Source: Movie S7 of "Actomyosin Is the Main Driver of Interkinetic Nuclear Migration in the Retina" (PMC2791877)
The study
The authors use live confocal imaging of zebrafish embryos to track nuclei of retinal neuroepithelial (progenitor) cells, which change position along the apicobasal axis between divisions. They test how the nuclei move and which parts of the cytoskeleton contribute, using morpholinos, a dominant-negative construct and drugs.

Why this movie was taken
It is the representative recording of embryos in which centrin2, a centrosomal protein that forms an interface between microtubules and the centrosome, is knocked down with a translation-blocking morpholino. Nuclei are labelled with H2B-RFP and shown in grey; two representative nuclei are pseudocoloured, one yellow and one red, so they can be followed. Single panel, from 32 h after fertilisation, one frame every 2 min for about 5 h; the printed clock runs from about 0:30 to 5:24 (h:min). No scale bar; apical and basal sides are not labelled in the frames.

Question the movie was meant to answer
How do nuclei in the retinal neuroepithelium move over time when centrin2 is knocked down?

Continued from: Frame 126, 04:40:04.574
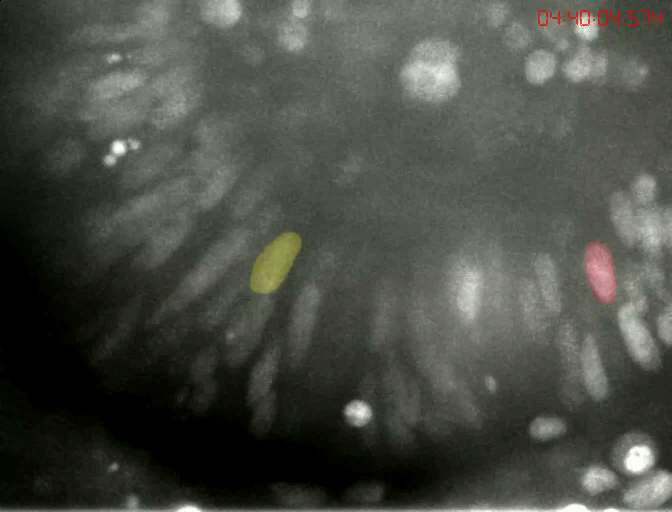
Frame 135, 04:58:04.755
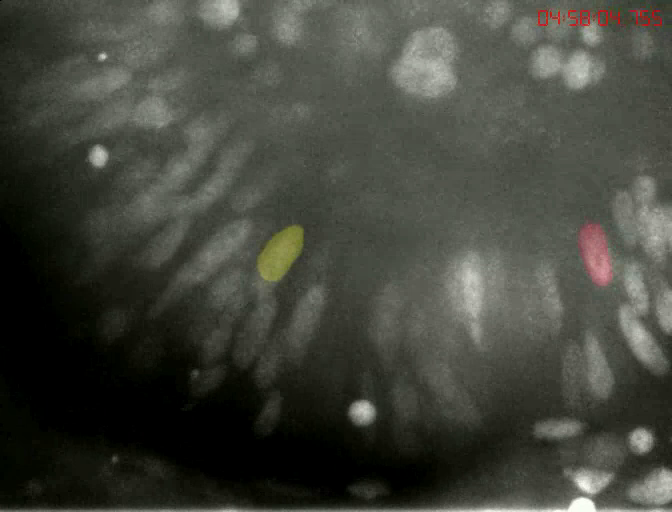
The red-tracked nucleus makes another basal excursion. After a slight apical dip to 4:46-4:50 it moves basally about a third of its length by 4:58, fastest around 4:52-4:54, while its flanking progenitor nucleus stays nearly put. Tissue visibly opens behind its apical end, so this step belongs to the nucleus and not to its outline. It makes no apical run and does not condense; fluctuating pushes or relaxation after contraction fit, with residual microtubule pulling still possible.

The yellow-tracked nucleus does not share this step. Its outline jumps basally around 4:52, but a bright cap of the nucleus stays uncovered at its apical end, so the jump is largely outlining.

The small body apical to the bright elongated nucleus moves back basally and meets its apical tip, which becomes a tapered tail by 4:52-4:58. It may be a fragment lying in the same narrow process, or a nuclear lobe on a thread too thin to see.

The bright round body stops near the apical border, still undivided. On the far flank, the apoptotic beads reshuffle and only one compact body remains by 4:54, displaced apically by 4:58; clumping, engulfment or loss of focus could explain this.

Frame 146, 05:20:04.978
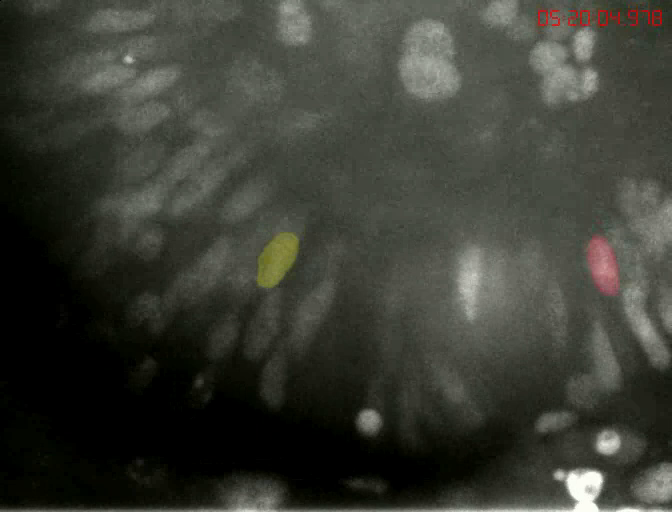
The tracked progenitor nuclei still only fluctuate around their basal positions, so after almost five hours of centrin2 knockdown neither has made a sustained run to the presumed apical surface. The red-tracked nucleus jitters until 5:16, then steps apically by about a quarter of its length by 5:20, recovering part of its last basal excursion. Its elongated flanking neighbour stretches basally around 5:16, so nuclei may be exchanging space, although brief actomyosin contraction would look similar. The yellow-tracked nucleus gains only about a tenth of its length apically, within local jitter; its apparent shortening around 5:10 leaves part of the nucleus outside the outline at the apical end, so it is not a real contraction.

The bright elongated nucleus loses its apical tail by 5:04, and a small bright body lies apical to it instead, close at 5:04, clearly apart by 5:08, near again at 5:14 and farthest away at 5:18, then out of view at 5:20. A separate chromatin fragment moving along the process, or in and out of focus, fits this better than a nuclear lobe.

The bright round body stays near the apical border, undivided. The compact far-flank body is gone by 5:02, through clearance or focus. Outside the retina, a bright, hollow body lies within a dimmer oval from 5:12, possibly an engulfed corpse or simply an overlap.

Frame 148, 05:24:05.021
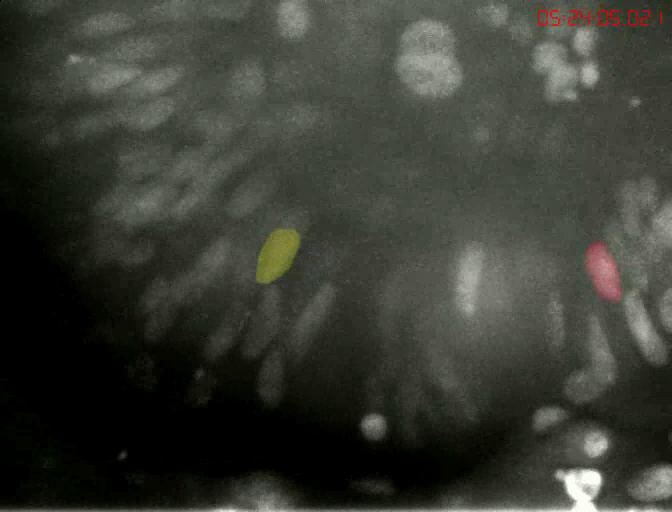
The red-tracked nucleus takes another small apical step, about a tenth of its length, all of it after 5:22. The basal end of its flanking progenitor nucleus draws back slightly the other way, so this is not simple shared drift. The yellow-tracked nucleus edges basally by even less, within its usual jitter. Neither condenses or begins a sustained apical run.

Across the recording, the red-tracked nucleus remains mobile under centrin2 knockdown, but its larger apical steps reverse and it ends about half a nuclear length more basal than it began. The yellow-tracked nucleus shows only small displacements once outline shifts are set aside. Fluctuating pushes or brief actomyosin contractions probably explain this; without a control or cytoskeletal label, the movie cannot show what centrin2 loss changed.

The bright elongated nucleus ends blunt, without its apical tail. Near the apical border on the red flank, a wedge-shaped and a rounder nucleus now look continuous, more likely overlapping than fused. The round body between the flanks remains undivided. The bright body outside the retina shifts sideways and looks less hollow; engulfment remains unproven.

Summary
Retinal progenitors span a crowded pseudostratified epithelium, and their nuclei move along narrow cells between divisions. H2B-RFP reveals only chromatin, so the forces must be inferred. From 0:30 nuclei lie at many depths, and both tracked nuclei sit near the presumed basal side. The red-tracked nucleus makes an apical excursion of about three-quarters of its length by 1:08, reverses by 1:46, appears to swap places with its neighbour around 2:00-2:24, then takes unequal steps both ways; by 5:24 it lies about half a nuclear length more basal than it began. The yellow-tracked nucleus shifts by no more than about a third of its length at a time; its larger apparent swings (4:14-4:40, 4:52) are mostly misplaced outlines. Neither visibly condenses or divides. A compact round body swings basally and apically by one to two diameters until about 2:52, then moves apically, mainly at 3:14-3:32 and again to 4:44, and stops near the apical border without dividing. Crowding and brief actomyosin contractions are probable causes; residual microtubule pulling remains possible. The radial architecture persists throughout.

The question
With centrin2 knocked down, the tracked nuclei still move, in irregular, mostly reversible steps separated by pauses, without a sustained apical run. The clearest evidence is the red-tracked excursion and return (0:30-1:46) and its later basal step (4:50-4:58), both exceeding the neighbours' motion. Saltatory back-and-forth movement is also described in the normal zebrafish retina [PMC4752345]. In the study's control movie one tracked nucleus covers about a nuclear length apically in some 20 min and divides, while the other only jitters. Its companion centrin2 morphant movie follows a nucleus that migrates apically by about 1.5 lengths and divides. The movie therefore answers the question partly: movement persists in this morphant, so an intact centrin2-dependent link is probably not essential for it. It has no knockdown readout or cytoskeletal label, so it cannot show whether movement is fully normal or which force drives it. Neither tracked nucleus divides, so pre-mitotic migration is untested here. Drift, focus and manual outlines blur small steps.

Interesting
1. The round body swings basally and apically, with basal turning points near 1:12, 2:04 and 2:52, before it moves to the apical border and stays there undivided. It is probably a dying cell jostled and then extruded, though mitotic delay after centrosome disruption is possible. I am moderately confident that it is not a normal pre-mitotic nucleus. Annexin V or a caspase reporter, phospho-histone H3 and a p53 morpholino control would help separate death, mitosis and morpholino toxicity.

2. Neighbouring nuclei sometimes take opposite steps: the red-tracked nucleus and its flanking neighbour at about 2:00-2:24, and untracked nuclei at 2:28-2:40. They could be exchanging space in a crowded sheet. My confidence is low, because only a few pairs were followed in one plane and the nuclei overlap. Three-dimensional tracking, correlation of neighbours' steps, and mosaic myosin inhibition would test this.

3. A small bright body repeatedly separates from and returns to the apical tip of the bright elongated nucleus between the flanks (2:04-2:40, 3:42-5:18). It is probably a chromatin fragment or micronucleus in the same process, though a lobe on an unseen thread is possible; my confidence is low to moderate. Imaging a nuclear envelope marker with a membrane label in full stacks would distinguish them.

